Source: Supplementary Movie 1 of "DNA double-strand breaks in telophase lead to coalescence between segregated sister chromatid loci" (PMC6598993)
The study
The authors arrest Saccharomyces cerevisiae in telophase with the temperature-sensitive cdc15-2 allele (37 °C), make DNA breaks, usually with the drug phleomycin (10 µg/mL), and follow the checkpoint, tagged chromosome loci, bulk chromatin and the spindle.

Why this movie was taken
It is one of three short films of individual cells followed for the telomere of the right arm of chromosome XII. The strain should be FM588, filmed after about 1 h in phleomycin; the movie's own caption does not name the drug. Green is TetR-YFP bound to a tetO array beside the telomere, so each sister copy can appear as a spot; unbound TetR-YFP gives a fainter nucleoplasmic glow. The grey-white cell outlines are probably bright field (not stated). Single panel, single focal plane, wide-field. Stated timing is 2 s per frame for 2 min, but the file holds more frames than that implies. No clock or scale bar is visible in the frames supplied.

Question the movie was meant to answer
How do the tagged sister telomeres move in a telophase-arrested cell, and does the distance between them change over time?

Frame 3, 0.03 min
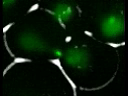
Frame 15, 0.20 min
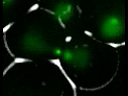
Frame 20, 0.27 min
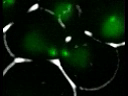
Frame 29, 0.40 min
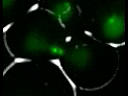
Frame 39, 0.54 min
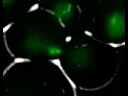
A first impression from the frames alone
One sister telomere leaves its own nuclear mass, crosses the neck and meets its sister while both bulk nuclei stay apart. Seen: the second TetR-YFP focus gathers inside the nearer nucleus, reaches its edge, passes the neck and ends touching the first focus, within roughly a quarter of a minute on the label clock. The two nuclear masses change their spacing little. Known: in unperturbed anaphase the stretched right arm of chromosome XII recoils toward its own nucleus, so this movement goes the other way. Inference: a force or link acts on this chromosome end, or on a thin bridge holding it, rather than on whole nuclei. The approach itself is what the movie was made to test. The one-sided crossing is the part the background does not explain.

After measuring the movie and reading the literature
A chromosome end crosses the neck and meets its twin
In one yeast cell held late in mitosis and probably treated with a DNA-breaking drug, one tagged chromosome end leaves its own nuclear mass, passes the bud neck in about 20 seconds and joins its twin, an event the authors already print for this very cell.

First, what could not be tested: no untreated telomere film is supplied and the film is one focal plane, so drug dependence and the 3D path stay open. The claim covers one event in one cell.

The event is real. The film holds about 60 distinct images with repeats, so 2 s per image stands. At the start one tagged chromosome end is a sharp spot just left of the bud neck; the other is a blur inside the right nuclear mass. Subtracting a late image of that mass shows the blur is there from the first frame, sharpens, and moves out. It crosses the neck at 20 to 24 s for every one of six neck lines tried, and the two spots are merged by about 34 s and stay so. From 8 to 28 s, 9 of 10 steps go toward the neck, while the other spot shows no net drift by the same test. The window was picked after seeing the event.

Some measurements cut against the first reading. The first spot is not in its nucleus; it is already about 2 µm ahead of its mass centre. The spots meet just past the neck with both ends extended, not inside the other nucleus. The left mass itself moves about 0.4 µm. The distance between spots changes by only 0.105 µm per 2 s, no faster than the printed mock mean of 0.138.

So the approach belongs mainly to one chromosome end, not to whole nuclei. A force or link is not shown. Random motion in a narrow channel followed by capture fits the small steps; recoil of a residual link fits the bias, and a reviewer raised it.

Of five other films opened, a clear crossing is seen in two, Movies 8 and 9, with enzyme-made breaks at another locus. Movie 10 is only consistent. In Movies 2 and 3, the same telomere, both spots lie on one side from the start and do not cross.

The source paper already has this. Figure 3b is the same cell from movie frame 20 through merger. The text describes DNA trafficking across the neck and a locus that 'moved through the bud neck to seek its sister'; Supplementary Figures 5 and 8 show related traffic. Relocation is little in rad9 cells. What remains is a per-sister track of the first 16 s. Normal anaphase recoil runs the other way, but its reversal is the paper's main claim.

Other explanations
These are drivers or alternatives; the first two can both fit the best explanation.
1. Recoil of a residual sister link: about 35% as a contributor. For: biased run (9 of 10 steps), focus 1 already drawn out to the neck, lasting merger. Against: no link is visible; focus 1 does not move toward focus 2, as a symmetric recoil would predict. Raised by a reviewer; the authors leave remaining linkages open.
2. Random motion in a narrow channel, then capture: about 40%. For: small steps; Movies 2 and 3 show merging and splitting. Against: the directional bias, though post hoc.
3. Active microtubule pull on this end: about 10%. No spindle marker in the film. Nocodazole alone raises interloci movement (0.274), so that motion does not need microtubules.
4. Focus change only: about 5%; template subtraction argues against.
5. Whole-nucleus motion as sole cause: about 5%; right mass does not approach.
6. Splice, drift or wrong clock: under 3%.

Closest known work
Nearest: PMC6598993 (source, opened): same cell and same event; what is left as new is only a per-sister track of its first 16 s. PMC12604858 (opened at passages): same group, cohesin; cites the coalescence, no neck-crossing track in the passages read. PMC11253511 (opened at passages): same group, Msc1; likewise. PMC2938479 (opened at passages): normal anaphase arm stretching and condensin-dependent recoil toward the pole; opposite direction, chromosomes without rDNA, no induced breaks. PMC8443446 (search abstract only, not opened): E. coli RecA-mediated repair between segregated sister loci; different organism and mechanism.

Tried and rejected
Splicing and clock error: repeats only. Focus 2 appearing from the bridge out of plane: not supported. Drift: outlines static. Choice of neck line: six lines tried, crossing stays at 20-24 s. Whole-nucleus approach: spacing falls only about 3 px. Faster-than-mock motion: measured and not found here, 0.105 µm per 2 s. Movies 2 and 3 as repeats of the crossing: not seen. Four-Gaussian fits constrain focus 2 poorly in frames 1-8, so the template residual was used early. The Movie 9 peak list also picks up bright-field edges, so that crossing rests on frames and peaks together. Not possible: mock telomere film, 3D track.

